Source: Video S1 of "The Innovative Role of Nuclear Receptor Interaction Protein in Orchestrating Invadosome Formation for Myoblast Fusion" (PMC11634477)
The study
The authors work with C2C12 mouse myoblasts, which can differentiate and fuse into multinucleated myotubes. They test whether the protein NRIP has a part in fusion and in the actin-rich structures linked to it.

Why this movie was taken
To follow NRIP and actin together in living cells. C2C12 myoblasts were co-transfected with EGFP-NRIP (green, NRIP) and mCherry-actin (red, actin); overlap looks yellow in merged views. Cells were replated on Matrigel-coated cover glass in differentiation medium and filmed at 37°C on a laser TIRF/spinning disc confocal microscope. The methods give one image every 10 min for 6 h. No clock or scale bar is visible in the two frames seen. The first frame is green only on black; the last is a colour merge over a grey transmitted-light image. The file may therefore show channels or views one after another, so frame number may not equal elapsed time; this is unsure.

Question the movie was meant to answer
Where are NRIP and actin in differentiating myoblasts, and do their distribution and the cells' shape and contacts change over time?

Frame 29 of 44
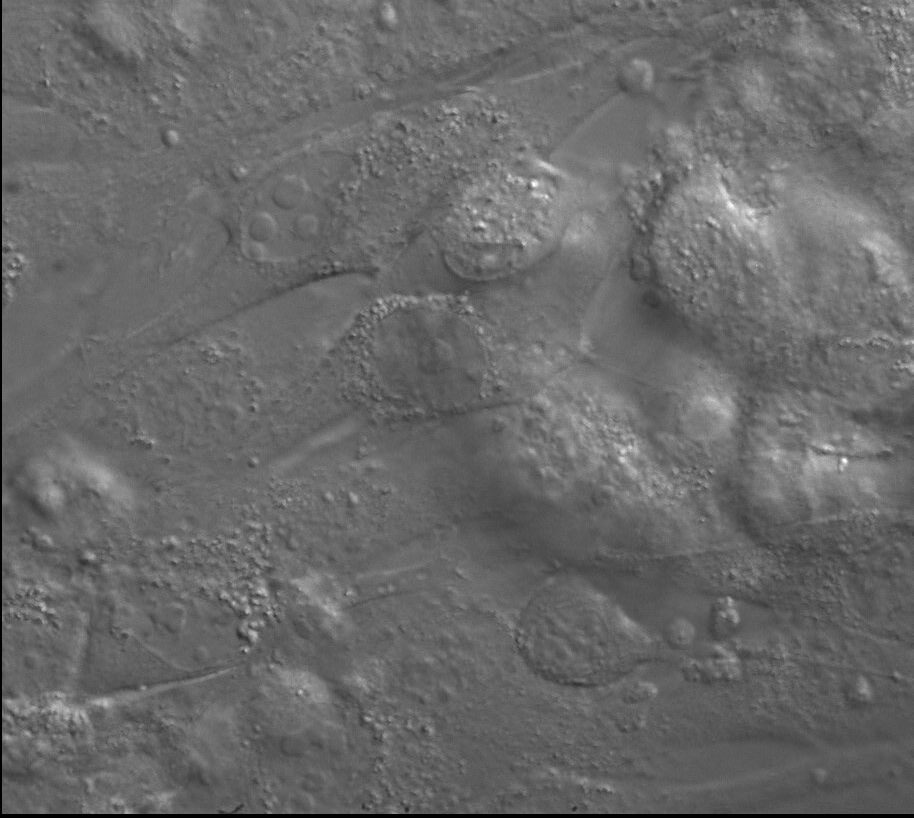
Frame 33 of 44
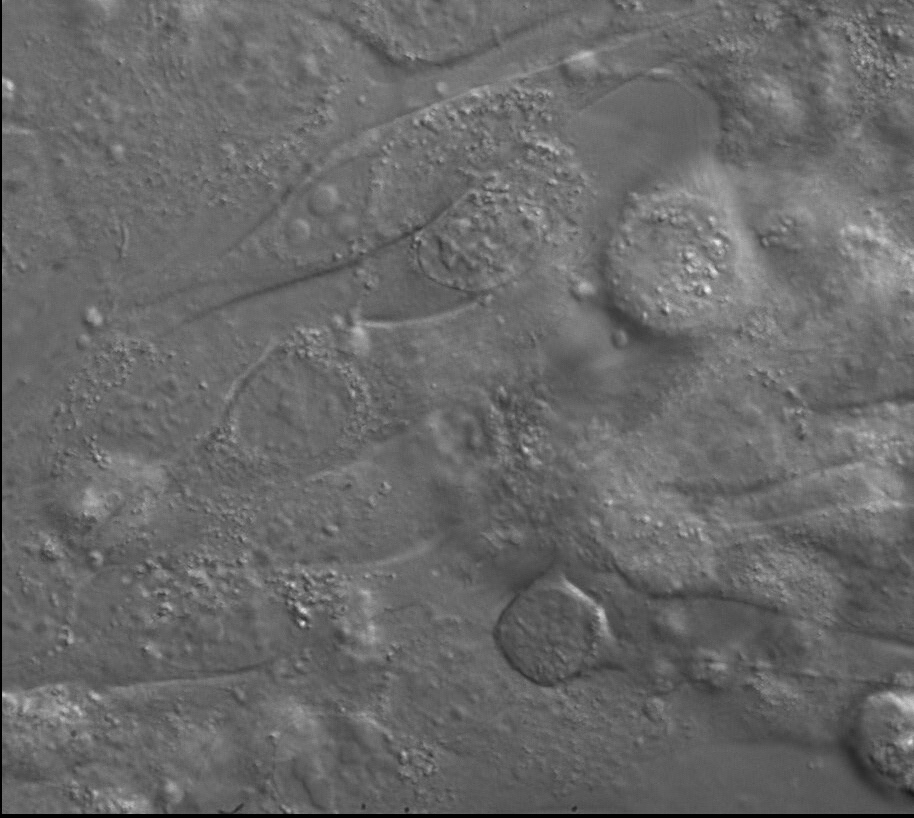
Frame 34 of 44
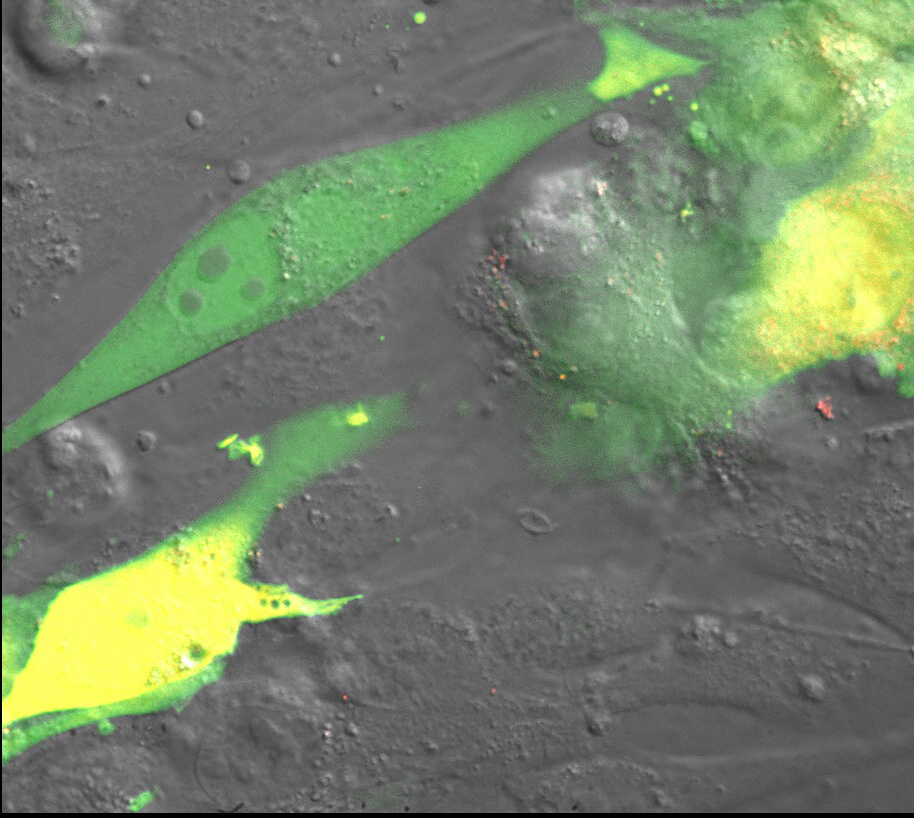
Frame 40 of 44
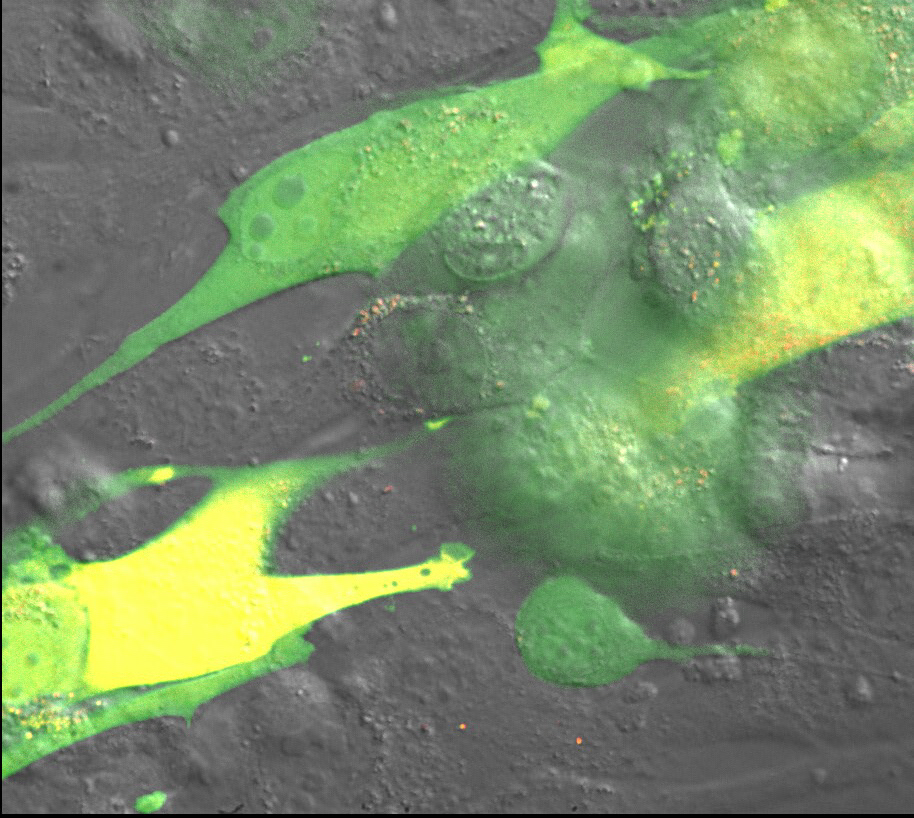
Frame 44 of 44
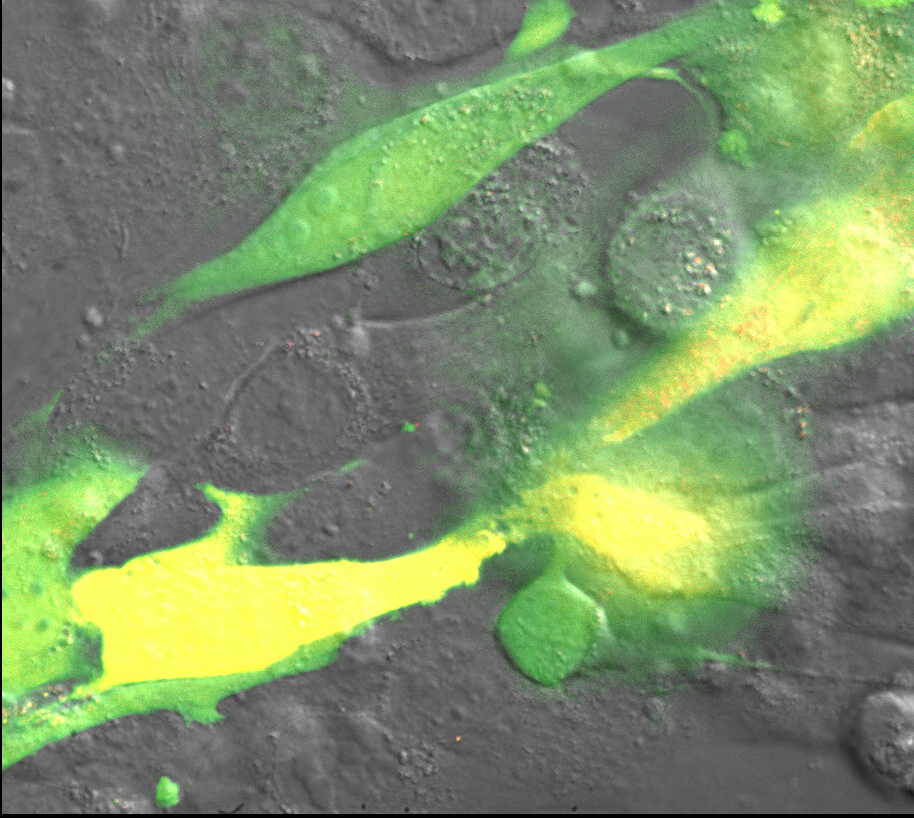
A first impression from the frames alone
Newcomer gains visible mCherry-actin as a spread cell's process reaches it. The frames show an almost NRIP-only glow at this site first. mCherry-actin becomes visible at frame 19 (frame 41 in the merge), while the dual-labelled spread cell extends a tapered process to the same place. By frames 22 and 44 that process, the newcomer and the brightest cell's tip all meet or overlap, with the small NRIP-labelled cell beside them. The notes follow the brightest cell's tip, but the spread cell is the earlier possible partner. Settling into focus and a display floor for weak mCherry are the leading explanations. Inference: the site could also hold two stacked cells, or the spread cell and newcomer could already share cytoplasm above the focal plane.

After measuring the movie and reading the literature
Blurry cell's red was not newly gained
In one muscle-cell movie, a blurry cell that seems to turn from green to yellow was already red, relative to its green, as soon as that could be measured, so the colour change is most simply explained by the cell brightening into view past the display's dark cut-off.

What cannot be tested comes first. There is one movie, one newcomer and no depth stack. Before time point 5 the newcomer is too dim, away from its neighbour, for its red to be measured.

The movie shows mouse muscle precursor cells carrying green NRIP and red actin. A diffuse green glow appears between a spread double-labelled cell and the long tip of the brightest cell, turns yellow and sharpens into a bright body. The first reader asked whether it gains red actin as the spread cell's process reaches it, while naming focus and a display floor as leading explanations.

The visible change is real, but green rises along with red. Red is cut to black wherever green is low. At matched green, red rose in none of seven testable time points: at green 65 it was 13.5, 11.2, 10.4, 9.0 and 10.0 from time point 7 to 11. It fell slightly, so the ratio is not strictly constant. Two low-red cells, measured the same way, had 0.0 and 0.9, so a green-only newcomer would have been recognised. The within-cell control is weaker: the spindle cell's rise is only a few grey levels.

This test cannot see both labels entering together from the spread cell, whose curve is nearly the same. A second measurement speaks against that: the newcomer ends brighter than the spread cell, which does not dim. A dark gap separates them at time point 11, though not clearly at 8 or 10.

The simplest explanation is an already double-labelled cell coming into focus. The sharpening is seen; vertical movement is inferred, and thickening or new synthesis of both proteins remain possible.

One narrow consequence follows for Figure 4B. The paper says contact with the bright tip led to diffusion of both proteins into the receiving cell at 90 min. Its own 60 min panel is already yellow inside the outline, and in the movie red is clear while the tip is 85 to 101 pixels away. So yellow in this one receiving cell is not by itself evidence of transfer from that tip. This does not show that fusion failed: the 90 min state is outside the file. Separately labelled partners, as in the paper's fixed-cell assay and in PMC12854672, would answer the question.

Verdict: the apparent gain is best read as a display-floor and focus effect. What is new is a caution about one figure, not new biology.

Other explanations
1. Red delivered by the spread cell to an NRIP-only newcomer, t5-t11: about 3%. For: process approaches, no gap at t8 or t10. Against: 0 of 7 time points show a rise.
2. Both labels delivered together by the spread cell: about 5%. For: the two curves nearly coincide (green 100-130, t11: newcomer 65, 84, 103; spread 70, 88, 101), so the ratio test cannot see it. Against: newcomer brighter than donor, donor not dimming, dark gap at t11.
3. Newcomer and spread cell already sharing cytoplasm above the plane: about 7%. For: same curve. Against: unequal brightness (focus and thickness weaken this) and the gap at t11.
4. Delivery by the brightest tip before t11: about 2%; the tip is 85-101 px away at t8-10. Later transfer is outside the file and untested.
5. Two stacked cells, one low-red and one dual-labelled: about 10%. For: the granular body and late bright body may be separate. Against: early granular-body glow already has red.
6. New synthesis of both proteins, or rounding and thickening, without focus change: about 10%; not separable without z-stacks.

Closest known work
PMC11634477 (source, opened): nearest. Same field; Fig 4B displays the pre-contact yellow, while the text reads the double label as transfer at contact. Left as new: only the measurement that red at matched green did not rise before contact in this one cell.
PMC12854672 (opened, passages): live imaging of invasive protrusions into receiving muscle cells, and fusion scored with separately labelled GFP and mScarlet cells. Same: protrusion into a partner. Differs: separate labels make mixing readable, unlike co-transfection.
PMC9618187, PMC11808421 (search abstracts only, not opened): colocalisation pitfalls and threshold effects, not fusion.

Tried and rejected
Drift: up to about 9 px between early frames, under 4 px later. Saturation: the brightest cell's red is near the ceiling (median 240-253), so its ratio cannot be used; the newcomer peaks at 231. Red spots: removed; they explain part of the early excess, and no rise appears. Wider smoothing (sigma 5) gives the same newcomer result but is unreliable in the punctate spread-cell edge. The spindle index from a check overstated the positive control and is replaced by matched bins. First tip-gap script cut off the tip; replaced by a check. My earlier wording 'before anything touched it' and 'from the start' is withdrawn: the process may overlap at t8 and t10, and t1-t4 are untestable. Five literature searches turned up no re-analysis.

